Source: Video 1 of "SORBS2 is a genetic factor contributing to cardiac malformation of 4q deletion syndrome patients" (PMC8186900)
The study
The authors study SORBS2, a gene in the chromosome 4q interval that encodes a sarcomeric Z-line and adaptor protein. They use shRNA knockdown in H1 human embryonic stem cells differentiated into cardiomyocytes in a chemically defined medium (CHIR99021, then Wnt-C59), together with knockout mice and patient sequencing.

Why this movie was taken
It is the control for two companion movies of cells carrying different SORBS2 shRNAs. It shows a live culture of control cells at differentiation day 20, in one panel and one red channel. The paper does not say what the red is; it is probably the Cherry reporter of the lentiviral shRNA vector (the control shRNA is a non-target scrambled sequence), which would mark transduced cells and is not a calcium or sarcomere sensor. The printed clock runs from 12.966 s to 15.433 s, over 129 frames (about 106 distinct), so roughly 20 ms per frame. Scale bar 100 µm.

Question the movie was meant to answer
What movement, if any, do control cells show at day 20, and what are its extent, timing and coordination across the field?

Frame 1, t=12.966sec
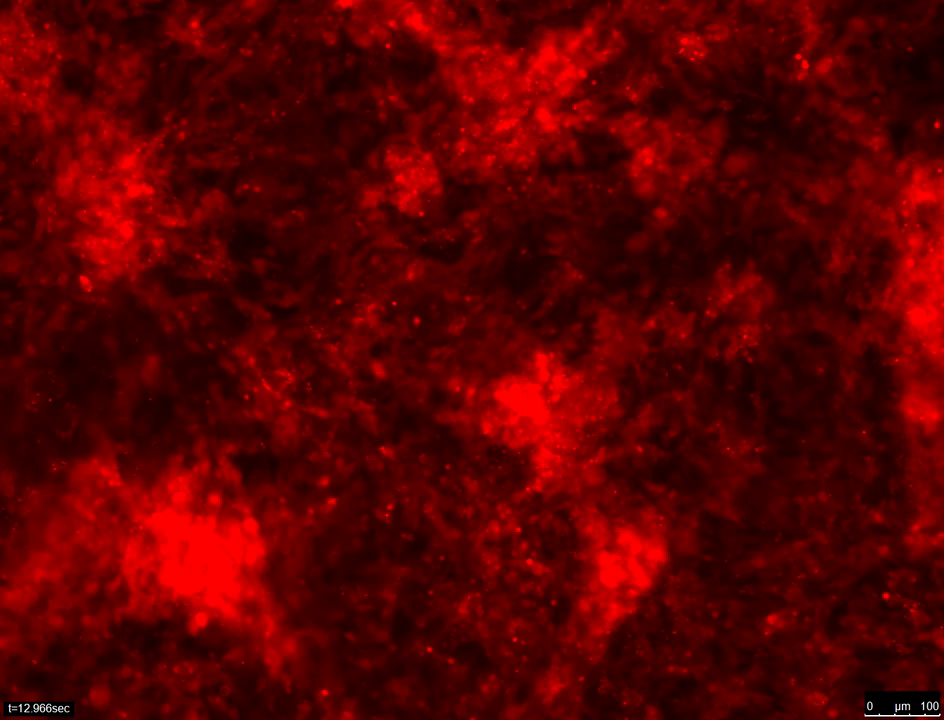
The culture is a dense sheet of human cells, 20 days after embryonic stem cells were steered toward heart muscle by first activating and then blocking Wnt signalling. In cardiomyocytes made this way, spontaneous action potentials let calcium in, the sarcoplasmic reticulum releases more, and myosin pulls actin so that Z-lines draw together; gap junctions carry excitation between cells, and adhesions pass the force to neighbours and substrate. SORBS2 sits at the Z-line as an adaptor, so losing it could impair sarcomere assembly or force transmission. These control cells should keep it, and the movie asks how far, when and how synchronously they move.

The cells form a continuous layer with brighter clusters roughly 100–200 µm across, joined by dimmer, partly fibrous-looking tissue. The signal is probably the vector's Cherry reporter, so bright clusters may be piled-up cells, strong expressers or both; dim areas could still hold cardiomyocytes. Individual sarcomeres are not resolved, and the reporter would not show calcium, so contraction must be read from displacement of cells and puncta. One frame cannot tell whether the sheet is relaxed, shortening or quiescent; it supplies only the reference positions.

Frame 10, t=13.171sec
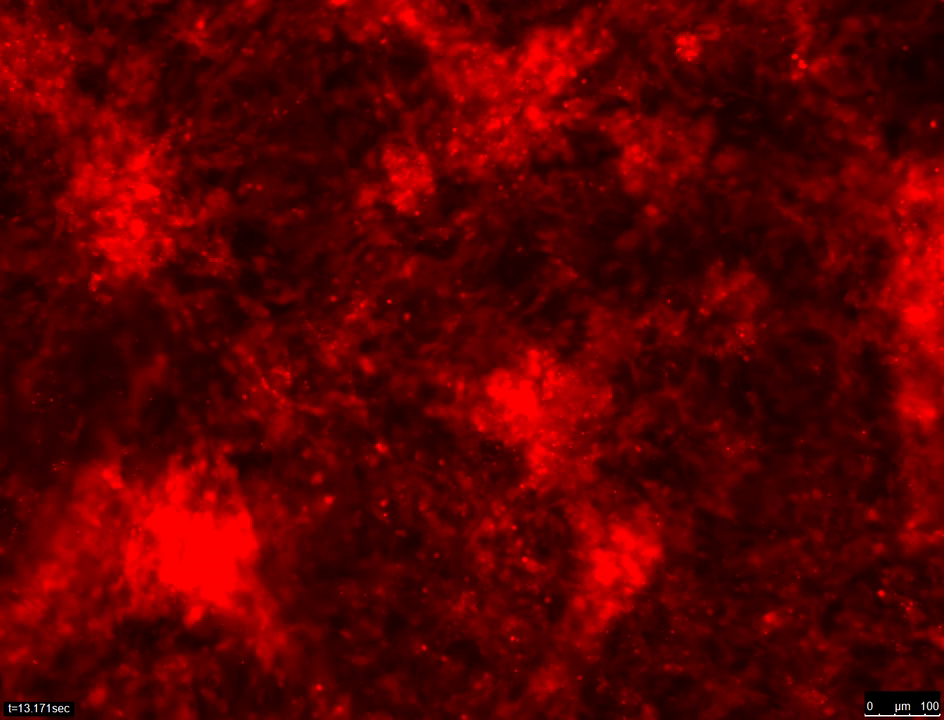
The control sheet is not quiescent: its left side contracts within about 0.2 s, most simply explained by cardiomyocytes shortening there. The upper-left cluster moves about 15 µm inward while the central cluster moves about 10 µm back toward it, shortening the tissue between them by about 4%. Locally the strain is larger: the tissue in and around the upper-left and lower-left clusters loses about 9% of its area and the upper middle about 5%. The centre and right move 5–10 µm the same way but do not shorten, and the upper right stretches by 2–3%. Stage drift would carry everything in one direction, so this pattern points to force generated inside the sheet. The lower-left cluster also looks slightly brighter, probably because its cells crowd together or shift in focus, not because they made more reporter.

Calcium-triggered sarcomere shortening, passed on through cell junctions, probably drives this, and the right-hand cells are probably being pulled before they shorten themselves. The left therefore seems to lead. The recorded images jump across this 205 ms, so the exact starting point, and whether excitation spread as a wave, cannot be read.

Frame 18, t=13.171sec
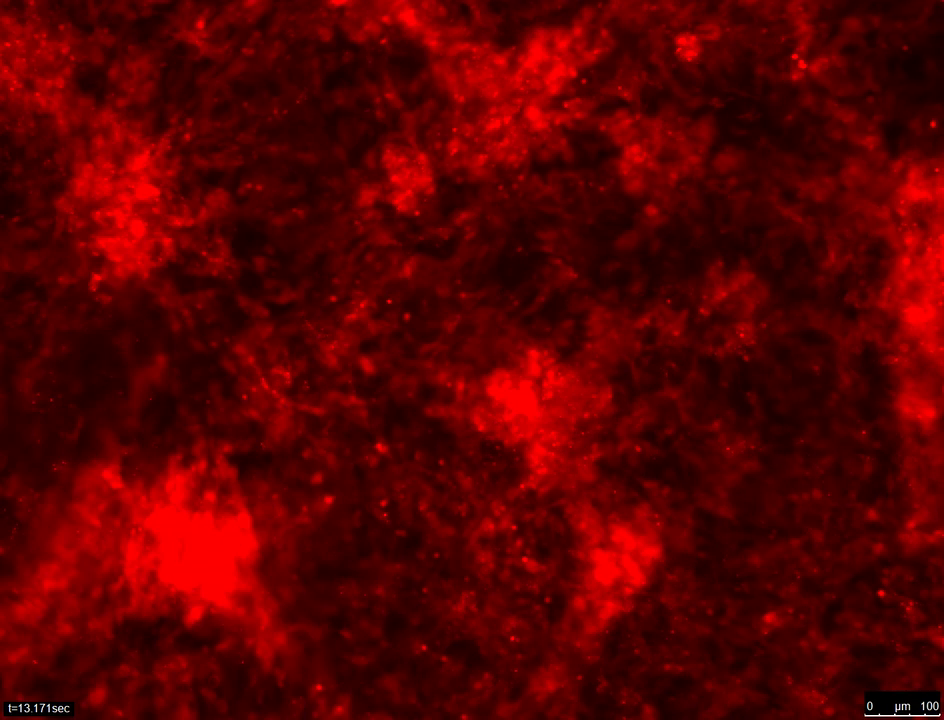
The control sheet shows no further movement here, but this is not evidence that the cells hold their contraction. The clusters, the dimmer tissue between them and individual puncta all keep their positions, and the clock stays at 13.171 s, so one recorded image is being repeated and no biological time has been sampled. A real plateau, with myosin still cycling on calcium-activated thin filaments while calcium is being cleared, would need the clock to advance over an unmoving tissue.

The converged positions are therefore a single snapshot of the shortened sheet. It could lie before, at or after peak shortening, so the displacements of about 10–15 µm are minimum estimates of this beat's extent. The duration of shortening and the onset of relaxation, when calcium return to the sarcoplasmic reticulum would let cross-bridges release, cannot be read until the clock moves on.

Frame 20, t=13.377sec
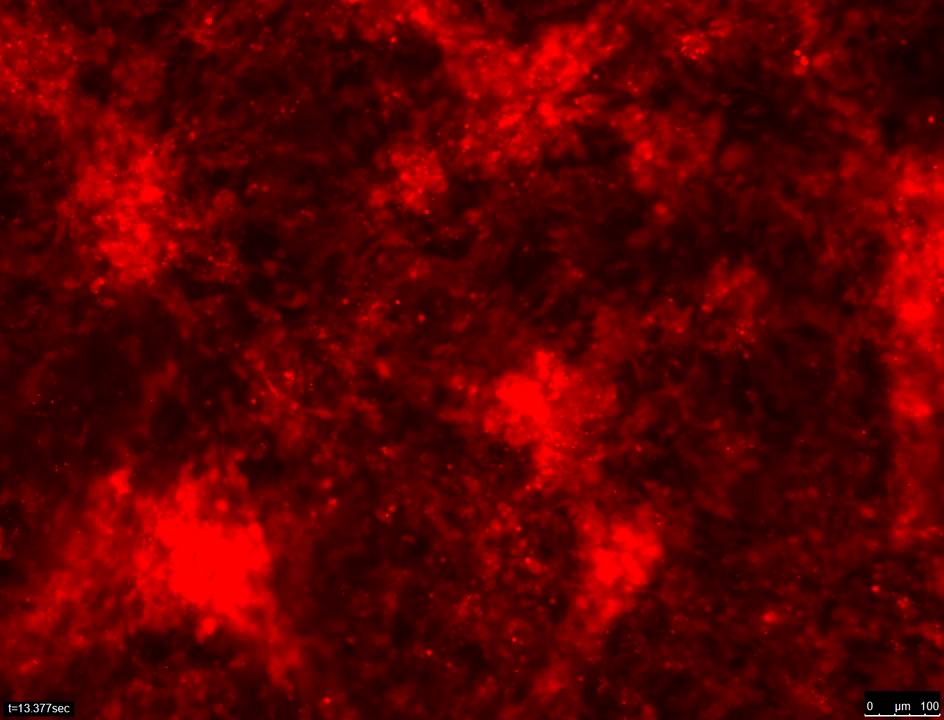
Contraction moves across the sheet: the centre and right now shorten while the upper left is already lengthening again. The central cluster reverses its leftward shift by about 9 µm, cells at the right edge come about 5–6 µm the opposite way, and the tissue between them shortens by roughly 2–3%. The tissue around the upper-left cluster regains about 6% of its area, although the cluster itself still moves inward by several micrometres. The lower-left cluster moves about 20 µm toward the lower middle of the culture and stays compact; the lower-right cluster hardly moves.

The simplest reading is that cardiomyocytes on the right shorten later, as the upper left relaxes, so the pull on the tissue between changes direction. Stronger contraction on the right, dragging still-active neighbours across, could add to it. In other stem-cell-derived sheets on rigid surfaces, complex local motion arises despite uniform action potentials [PMC9299844], so this mechanical order need not be the electrical one. Both clock steps so far are about 0.2 s, too coarse to follow electrical spread.

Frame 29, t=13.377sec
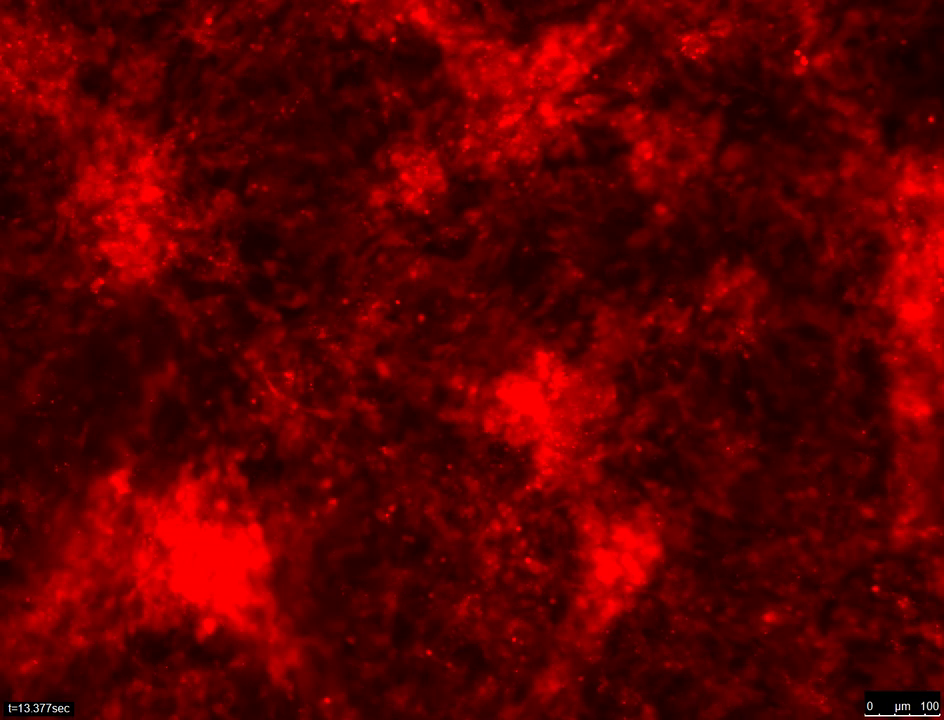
The control sheet shows no new movement: every cluster and the tissue between them keeps its position while the clock stays at 13.377 s, so this is again one recorded image repeated, not a sustained contraction. The uneven state described before, with left-hand clusters drawn inward and the central cluster back near its first position, is therefore one instant of the beat, and nothing yet shows how long the cells hold it.

The clock has now advanced twice by about 0.205 s, with the image held between steps, so the tissue appears to be sampled about five times per second rather than every 20 ms. Stem-cell-derived cardiomyocytes commonly shorten and relax within several hundred milliseconds, so a beat would get only a few samples. That is enough to detect contraction and large regional differences, but peak shortening, calcium-dependent relaxation speed and fast gap-junction conduction could fall between images.

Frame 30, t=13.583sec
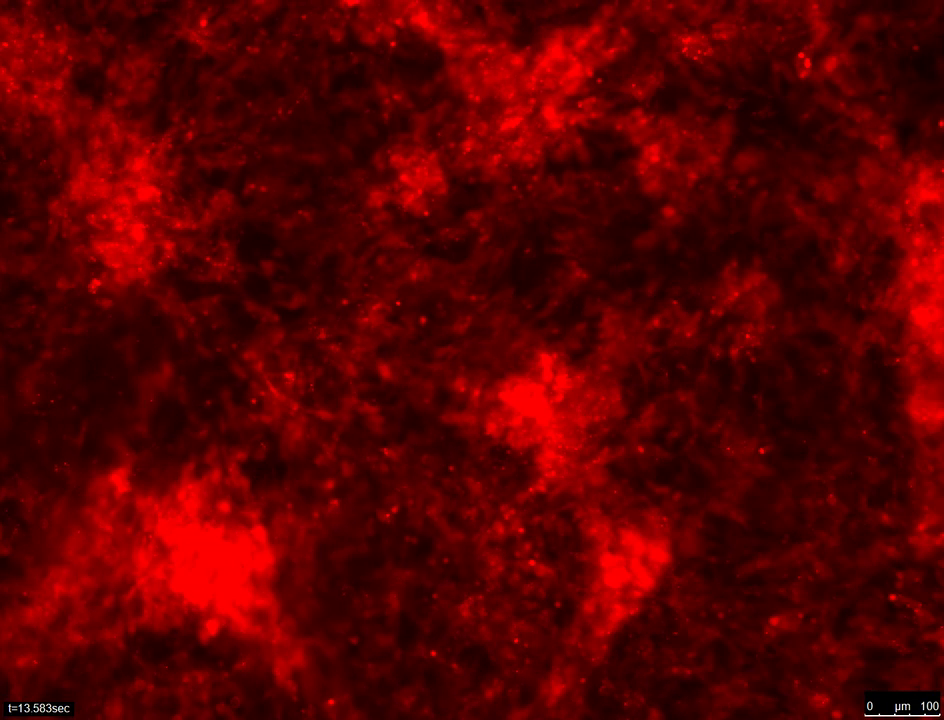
Most of the control sheet lengthens again, most simply because its cardiomyocytes are relaxing. The cells at the right edge swing outward by roughly 15–20 µm and the lower-right cluster by about 13 µm, while the central cluster moves only about 5 µm the same way, so the tissue between centre and right edge stretches by 2–3% and undoes its last shortening. The left recoils too: the upper-left cluster backs outward by about 6 µm, and the lower-left tissue expands by about 3% of its area as its outer margin moves out and its inner edge creeps further in. It still keeps a deficit of about 4%, the largest in the sheet. These opposed, graded shifts argue against stage drift.

Underneath, calcium is probably returning to the sarcoplasmic reticulum, cross-bridges detach, and stretched titin, matrix and neighbouring cells pull the tissue out. The right-edge and central cells both lie about 5 µm beyond their first positions, so the tissue between them is close to its first recorded length, while some areas at the far right are stretched by 1–2%. This shared shift probably comes from the lower left still being drawn in, or from pull outside the field.

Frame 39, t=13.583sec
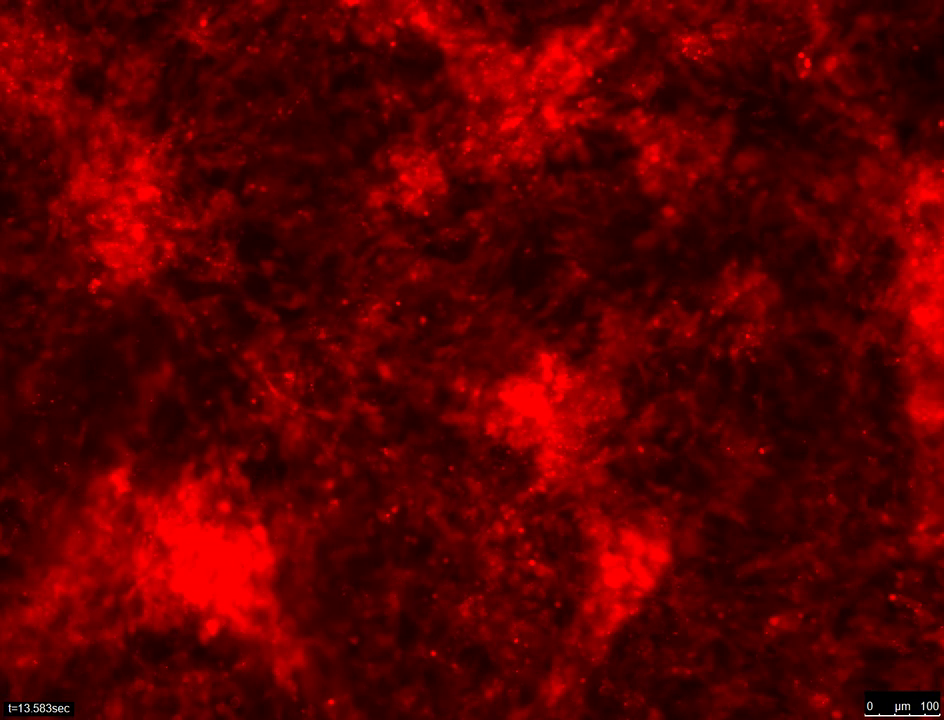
The control sheet shows no new movement: the clusters, the dimmer tissue and even single puncta keep their positions while the clock stays at 13.583 s. This is the same recorded image held again, so it does not show cardiomyocytes resting between beats, nor a pause in relaxation.

The mixed state described before, with the right side lengthened and the lower-left cluster still drawn inward, is therefore a single instant. Calcium clearance and cross-bridge detachment are probably further along on the right than on the left, but a left side still held in by its neighbours' pull would look the same. Shortening and the right side's recoil both fall within the 0.62 s sampled so far, a plausible duration for a stem-cell-derived cardiomyocyte beat. Whether the left-hand cells follow, and whether the sheet then rests, needs the next clock step.

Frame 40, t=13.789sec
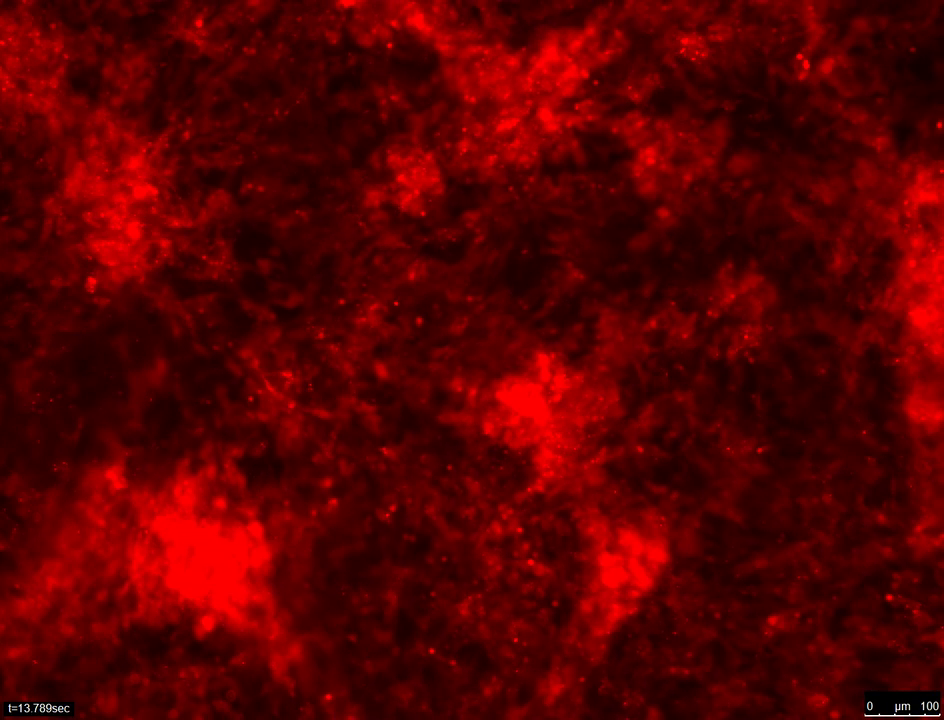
The left side of the control sheet goes on recoiling, and the lower-left cluster, whose inner edge still crept inward at the last step, now moves outward as a whole. Its body shifts about 7 µm and its outer margin more, undoing less than half of its earlier inward shift. The tissue in the cluster regains only about 1% of its area and stays about 2% smaller than at first. The upper-left cluster continues outward by about 6 µm.

The rest of the sheet shifts the same way by about 3–7 µm, the lower-right cluster and right-edge cells by slightly less. This shared component could be the relaxing left side no longer pulling against its neighbours, pull from cells outside the field, or slight drift. Only the lower-left excess clearly marks local recoil; the tissue between it and the centre hardly changes length.

Displacements are smaller than in the earlier steps, which fits late relaxation: falling calcium leaves few attached cross-bridges, and elastic recoil slows. Whether the sheet now rests is not yet shown.

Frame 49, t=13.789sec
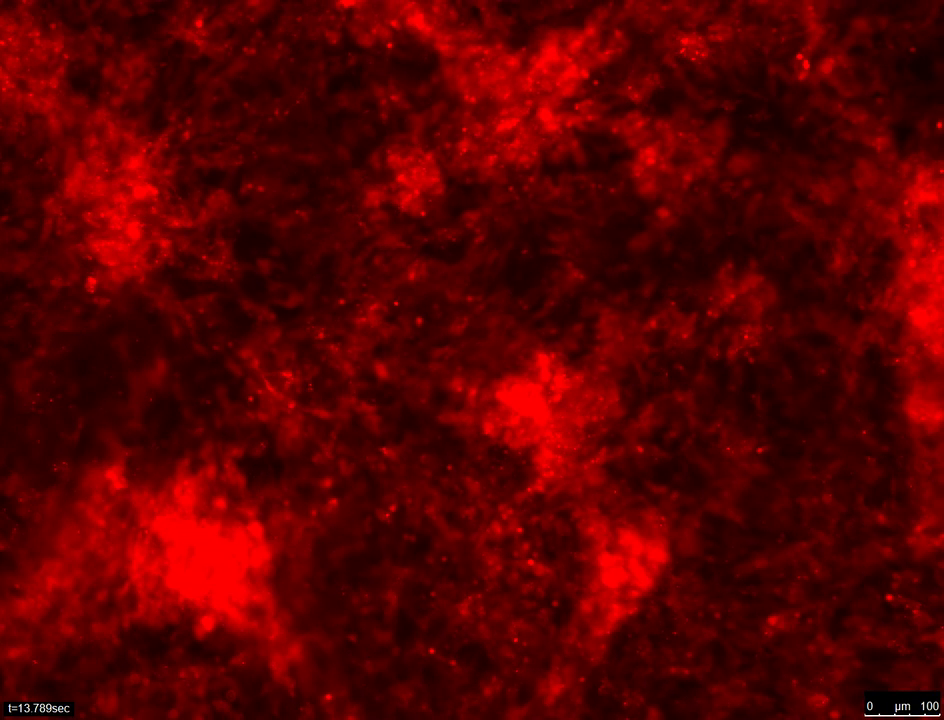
The control sheet shows no new movement: the lower-left cluster, the central cluster and single puncta all stay in place while the clock remains at 13.789 s. This is the same image held, so it cannot show that the cardiomyocytes have reached diastolic rest.

The tissue is therefore known only at one instant of late recoil, with the lower-left cells still partly drawn inward. They could be finishing relaxation, as remaining cross-bridges detach and elastic elements pull them out, or settling at a slightly different resting position. Five distinct time points over 0.82 s now cover one shortening and most of its recoil, but no second beat, so neither beating rate nor rhythm can be read yet.

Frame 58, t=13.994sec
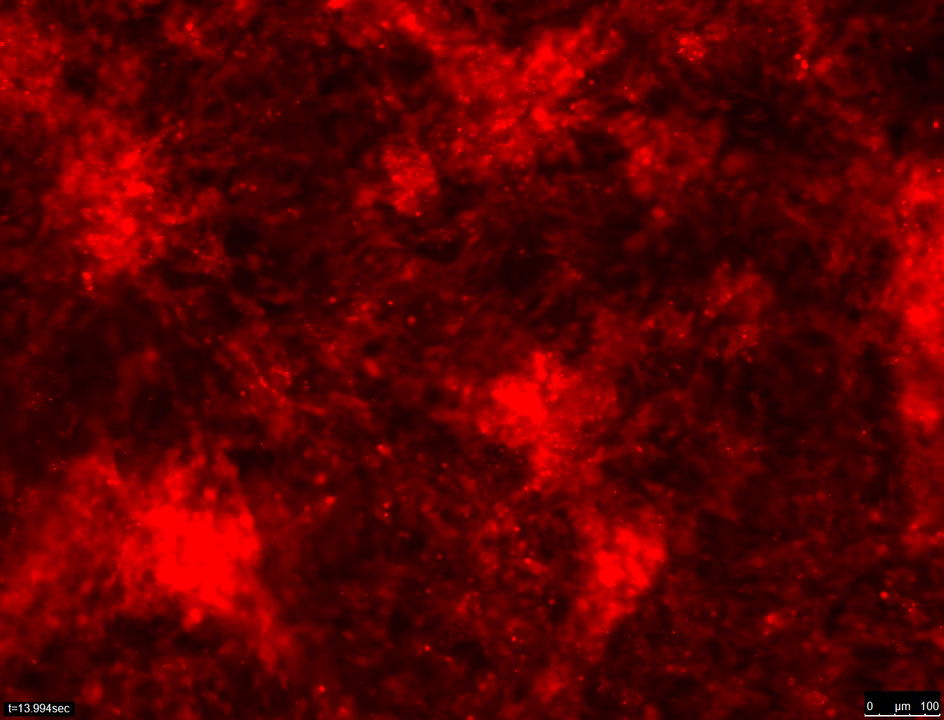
Two things overlap: the lower-left cells finish relaxing and a second contraction begins around the upper-left cluster. The tissue there loses about 7% of its area, converging from its right-hand side while the cells at the sheet's outer margin hardly move. Elsewhere the sheet does not shorten, so the upper left again leads, and these cardiomyocytes beat repeatedly.

The lower-left cluster moves about 17 µm outward, more than twice the previous step, and its tissue regains about 2% of its area, close to its first size. That much fits cross-bridges releasing as calcium falls. The cluster ends about 7 µm beyond its first position, however, so part of the move is probably a pull from the newly shortening tissue above it. The shift fades with distance: about 14 µm for puncta between this cluster and the centre, 4–5 µm for the central and lower-right clusters and the right-edge cells. The right-edge shift needs no local contraction, because the tissue between centre and edge keeps its length.

Underneath, a new action potential has probably released calcium in the upper-left cells first. Locally, shortening was last sampled 0.82 s earlier, but one interval sampled every 0.2 s says nothing about regularity.

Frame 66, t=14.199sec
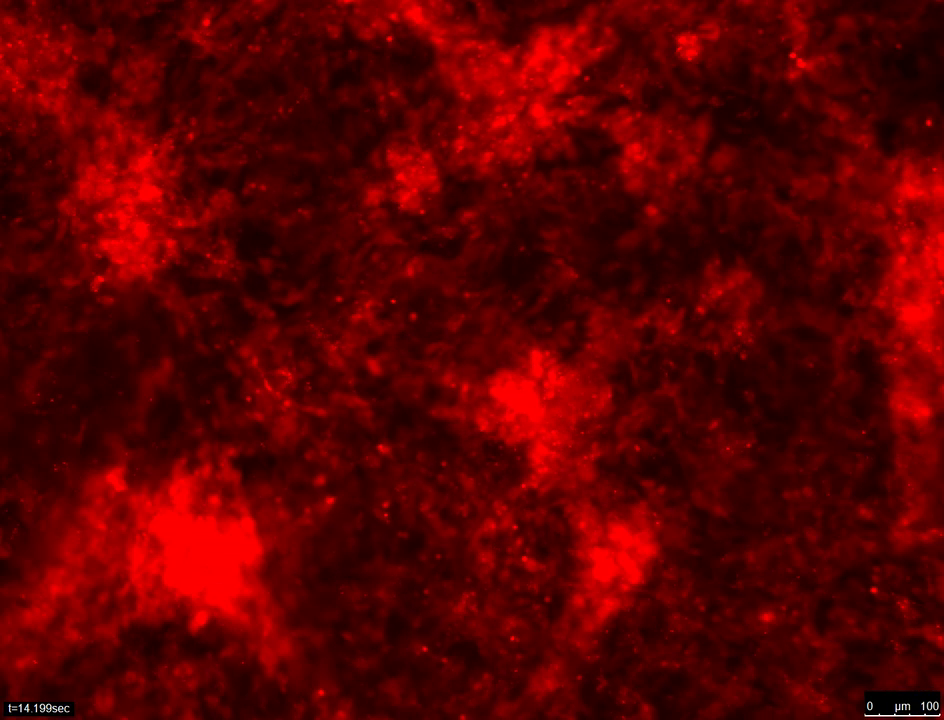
The second contraction spreads from the upper left across the control sheet. The lower-left tissue loses about 10% of its area, and the upper middle, the centre and parts of the right lose 2–4%, while the upper-left tissue stays about 6% smaller than at first. The upper-left cluster moves inward by about 19 µm and the lower-left one by roughly 9 µm. The right-edge and lower-right cells move the opposite way by about 10–13 µm, and the central cluster shifts toward the left by about 6 µm. The tissue between the upper-left and central clusters shortens by about 4%. The lower-left cluster again brightens slightly and compacts, probably through crowding or a focus shift.

Myosin is probably now engaged on the left and in the centre together, so pulls from both sides converge. Averaged over the field, the tissue area is about 3% below its first value, the deepest shortening sampled so far.

The second beat was caught earlier in its course one step ago than the first beat was at its first sample, and this image combines features of the first beat's two shortened images. The interval is therefore probably between 0.82 and 1.03 s, near 60–70 beats per minute. No shared resting pause was sampled before this beat.

